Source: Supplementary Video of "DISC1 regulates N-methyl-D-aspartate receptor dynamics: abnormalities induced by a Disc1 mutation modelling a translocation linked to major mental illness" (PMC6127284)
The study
The authors ask whether DISC1, a gene disrupted by a chromosomal translocation linked to major mental illness, affects the movement of NMDA receptors in dendrites of cultured mouse hippocampal neurons.

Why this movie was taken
It illustrates the live-imaging assay. Neurons (about 7–8 days in vitro) were co-transfected with the obligatory NMDA receptor subunit GluN1 fused to Dendra2, plus HA–GluN2B to promote receptor assembly. Dendra2 is green until photoconverted to stable red; it was converted in a region of interest on a primary dendrite. The single grey-scale panel most likely shows the red, photoconverted signal. The white outlines probably mark the segmented dendrite, and the yellow box in the first frame probably the photoconverted region; neither is explained. Genotype and any DISC1 construct in this neuron are not stated. According to the methods, images were taken every 15 s for 3 min, which fits the 13 frames; no clock is printed. A scale bar is drawn, length not given.

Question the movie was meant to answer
What happens over time to the position and brightness of the GluN1–Dendra2 converted at one site in the dendrite?

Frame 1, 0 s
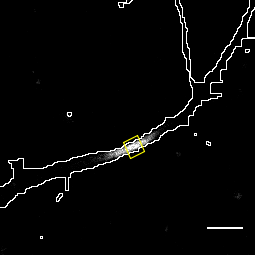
The dendrite is a supply route for NMDA receptors, and here one short stretch of it carries a tagged cohort of GluN1 whose departure can be followed. GluN1 is a membrane protein that assembles with GluN2 subunits in the endoplasmic reticulum. From other work, receptors then travel in vesicles along microtubules, driven by kinesins and dynein, and also move laterally within ER and surface membranes. DISC1 is known to associate with motor-adaptor complexes, so it could plausibly influence this traffic. Conversion is irreversible, so the movie works as a pulse-chase: signal lost from the box should reflect export or bleaching, and signal gained beyond it should reflect arrival.

At this first time point the converted GluN1–Dendra2 is concentrated in the boxed segment, but it already fades off along the shaft on both sides, somewhat farther toward the thicker end, which is probably the somatic side. That spread may be molecules that moved during conversion, or stray conversion light reaching past the box. The signal is fairly smooth rather than punctate, which suggests a pool dispersed through ER or surface membrane, or many unresolved vesicles. The branch point and its daughter dendrites show essentially no converted receptor, leaving a dark background for detecting arrivals.

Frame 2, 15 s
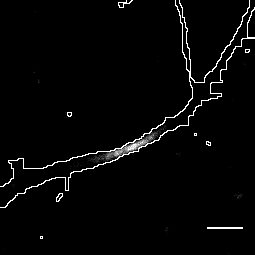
The converted GluN1 cohort is already spreading out of its source segment in both directions along the shaft. Within 15 s the brightest stretch becomes shorter and slightly dimmer, while receptor signal reaches farther toward the branch point and farther toward the thicker, probably somatic, end. Bleaching may contribute to the central loss, but it cannot create the gain on the flanks, so at least part of the pool is mobile.

The peak stays at the conversion site, and no separate packet leaves it. That pattern fits diffusion-like exchange, probably through dendritic ER membrane, perhaps with some receptors in the surface membrane. Many unresolved vesicles carried both ways by motors on the mixed-polarity microtubules known in dendrites would look similar, and 15 s sampling could miss fast individual runs. This ongoing spread makes it more likely that some of the initial halo was movement during conversion.

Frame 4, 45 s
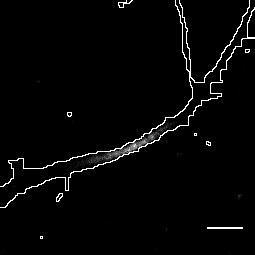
The mobile GluN1 pool keeps draining from the conversion site into the shaft on both sides, flattening the gradient. Between 15 and 45 s the central peak dims steadily but stays in place, while faint receptor signal extends toward the branch point and well into the thicker, probably somatic, stretch. A pool carried mainly one way would have shifted its peak, so balanced, diffusion-like exchange remains the simplest reading, though bidirectional vesicle traffic is not excluded.

The cohort also looks less uniform now. A small patch on the branch-point side holds its brightness as the centre fades, and it sits where a weaker local maximum was already present at 15 s, so it is not a packet travelling outward. It may mark receptors held in a denser patch of ER, a slow endosome or a membrane cluster, with arrivals offsetting losses; noise could exaggerate it. The daughter dendrites still show no clear arrival.

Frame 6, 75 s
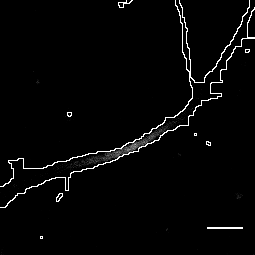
The converted GluN1 cohort keeps mixing with unconverted receptors along the shaft, leaving a lower, smoother gradient. From 45 to 75 s the centre dims by about a quarter without its peak moving, while faint receptor signal reaches slightly farther into the thicker, probably somatic, stretch. On the other side the first sparse receptors now reach the shaft just below the branch point, where there was almost none at 45 s. Bleaching cannot produce these arrivals, though it probably adds to the central loss, because the visible cohort as a whole also shrinks.

The patch on the branch-point side is still a weak local maximum at 60 s and is fainter, but in the same place, at 75 s. A vesicle cluster passing along the shaft should have moved on in that time, so a fixed feature, such as denser ER or a thicker piece of dendrite, fits better.

Slower spreading is expected of diffusion as the gradient shallows, whereas sustained one-way transport of the whole pool should have moved the peak. Most of the remaining cohort is still near its source, and none is clearly visible in the daughter dendrites.

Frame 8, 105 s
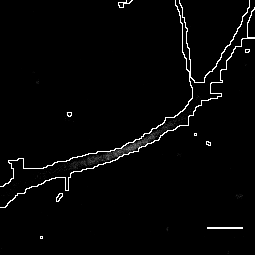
The converted GluN1 cohort is still relaxing toward an even spread along the shaft. The centre dims again by 105 s and its peak is lower and broader over the source segment. The middle of the stretch toward the thicker, probably somatic, end has kept its brightness meanwhile, so it rises from under two-fifths to about half of the central level, and receptor signal farther out that way is brighter than at 75 s. Bleaching alone would dim every region in proportion, so receptors are still being exchanged.

On the branch-point side, the small patch sharpens again at 90 s and softens by 105 s in the same place as before. Receptors may repeatedly pass through a denser piece of ER, a slow endosome or a thicker piece of dendrite there, with flicker changing how strongly it stands out. The maximum has not travelled, which still favours diffusion-like or balanced two-way movement. Sparse receptors remain visible just below the branch point, but the daughter dendrites show no clear arrival.

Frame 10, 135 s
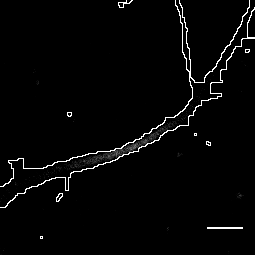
The converted GluN1 cohort redistributes slowly, as expected once its gradient along the shaft is shallow, but it is still gaining ground at both ends. Between 105 and 135 s the plateau over the source segment dims slightly without shifting. Over the same time sparse receptor signal increases in the far part of the thicker, probably somatic, stretch and just below the branch point, with a few receptors at the branch point itself. These gains are faint but stand clear of the empty background, so the outer receptors have arrived along the shaft. Bleaching could explain much of the central dimming, and the daughter dendrites still show no clear arrival.

The patch on the branch-point side is especially clear at 120 s and weakens by 135 s, in the same place as before. Its repeated appearance there favours a fixed feature, perhaps denser ER or a site where vesicles pause, over a passing cluster. Receptors there would be exchanging with the mobile pool rather than being trapped, though a locally thicker piece of dendrite could look alike.

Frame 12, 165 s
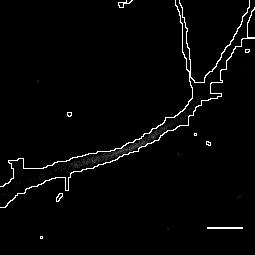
The converted GluN1 cohort is now spread much more evenly than at the start, though not uniformly. The stretch occupied at half-maximum has grown from about 2.5 to about 4.5 box lengths. Along the midline the thicker, probably somatic, side holds roughly two-thirds of the source level before falling sharply farther out, while the branch-point side still slopes down. The source segment and its near flanks dim mostly between 135 and 150 s and little after that, whereas the middle of the thicker stretch roughly keeps its brightness. Uniform bleaching would lower these regions in proportion, so continued exchange of receptors probably contributes.

Receptors keep accumulating sparsely at the approach to the branch point while the source fades, so the cohort is still extending that way. The small patch on the branch-point side stands out at 150 s and is still there at 165 s, at the same site as before, which fits a local ER density, a pausing site or a thicker piece of dendrite. No packet travels along the shaft, and the daughter dendrites show no clear arrival, so diffusion-like or balanced two-way movement remains the best reading.

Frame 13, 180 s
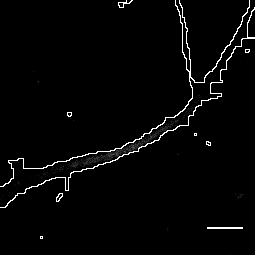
The converted GluN1 cohort is still creeping outward in this last interval: the low, broad distribution over the source segment dims slightly, while sparse receptor signal at the branch point increases a little. No clear, sustained arrival is seen in the daughter dendrites. The patch on the branch-point side is fainter at 180 s but still exceeds the shaft on either side of it. It has kept one position since 15 s, so a fixed feature such as denser ER, a pausing site or a locally thicker shaft is likelier than flicker alone, although flicker probably makes it sharpen and soften.

Over 3 min, the gains on both flanks and the late arrivals at the branch point show that part of the pool is mobile, and the fixed, flattening peak favours diffusion-like or balanced two-way movement over net transport. More than half of the total visible signal is lost as well, beginning in the first interval. Redistribution alone does not explain that; bleaching probably contributes throughout, and some receptor may have become too dilute to see. One neuron of unstated genotype cannot reveal DISC1's effect, and directed runs by a small vesicle fraction could be hidden here.

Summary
The dendrite distributes NMDA receptors through ER, vesicles and surface membrane, and photoconversion tags the GluN1 in one short stretch so that its exit can be followed. At 0 s the tagged GluN1 is concentrated at the source, with a halo on both sides that reflects early movement or stray conversion light. By 15 s receptors are reaching both flanks as the centre dims. By 45 s they extend toward the branch point and well into the thicker, probably somatic, stretch. From 75 s sparse receptors appear just below the branch point, and they increase there through 180 s, while the gradient flattens into a low plateau. By 180 s a broad, faint distribution remains, about twice as wide as at the start and still slightly highest near the source. The main peak never travels, and no packet is seen leaving. Diffusion-like exchange, probably in ER or surface membrane, is the simplest reading, but balanced vesicle traffic in both directions would look similar. More than half of the total visible signal also disappears, beginning in the first interval, so bleaching probably acts throughout; some receptor may also have become too dilute to see.

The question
The converted GluN1–Dendra2 dims at its source and spreads both ways along the shaft, while its maximum stays near the source. The movie answers this clearly for the overall pattern: 0, 15 and 45 s show central loss with gain on both flanks, and 75 to 180 s show faint arrivals up to the branch point, neither of which bleaching can produce. Symmetric diffusion combined with uniform loss reproduces most of the profile's change; loss alone or spreading alone does not. The movie answers only partly how much receptor left, because bleaching is uncorrected and the dimmest signal is cut off. It does not separate diffusion from bidirectional transport, since 15 s sampling could miss fast runs. No sustained arrival is seen in the daughter dendrites. One neuron of unstated genotype says nothing about DISC1's effect.

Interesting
First, the receptor pool looks mostly smooth, so much of the tagged GluN1 may lie in ER. I am moderately confident, because unresolved vesicles could look alike. A small patch on the branch-point side nevertheless keeps one position from 15 s onward while sharpening and softening; it may be denser ER, a pausing site or simply thicker dendrite. Co-imaging an ER marker and a volume marker, surface labelling and faster imaging with and without microtubule depolymerisation would separate these.

Second, receptor signal extends somewhat farther into the thicker, probably somatic, stretch than toward the branch point. The signal outside the source is split about two to one in favour of the thicker side at the start and at the end, so the uneven starting halo and the larger shaft could explain it without a retrograde bias. Confidence is moderate. Normalising to unconverted Dendra2 and repeating conversions at several sites, with the soma identified, would test it.

Third, a faint maximum persists at the source at 180 s. It could be a slowly exchanging fraction or just incomplete diffusion, and I cannot tell which. Longer recordings, bleach-corrected and fitted to one- and two-pool models, would decide; a freely diffusing ER membrane protein would be a useful control.

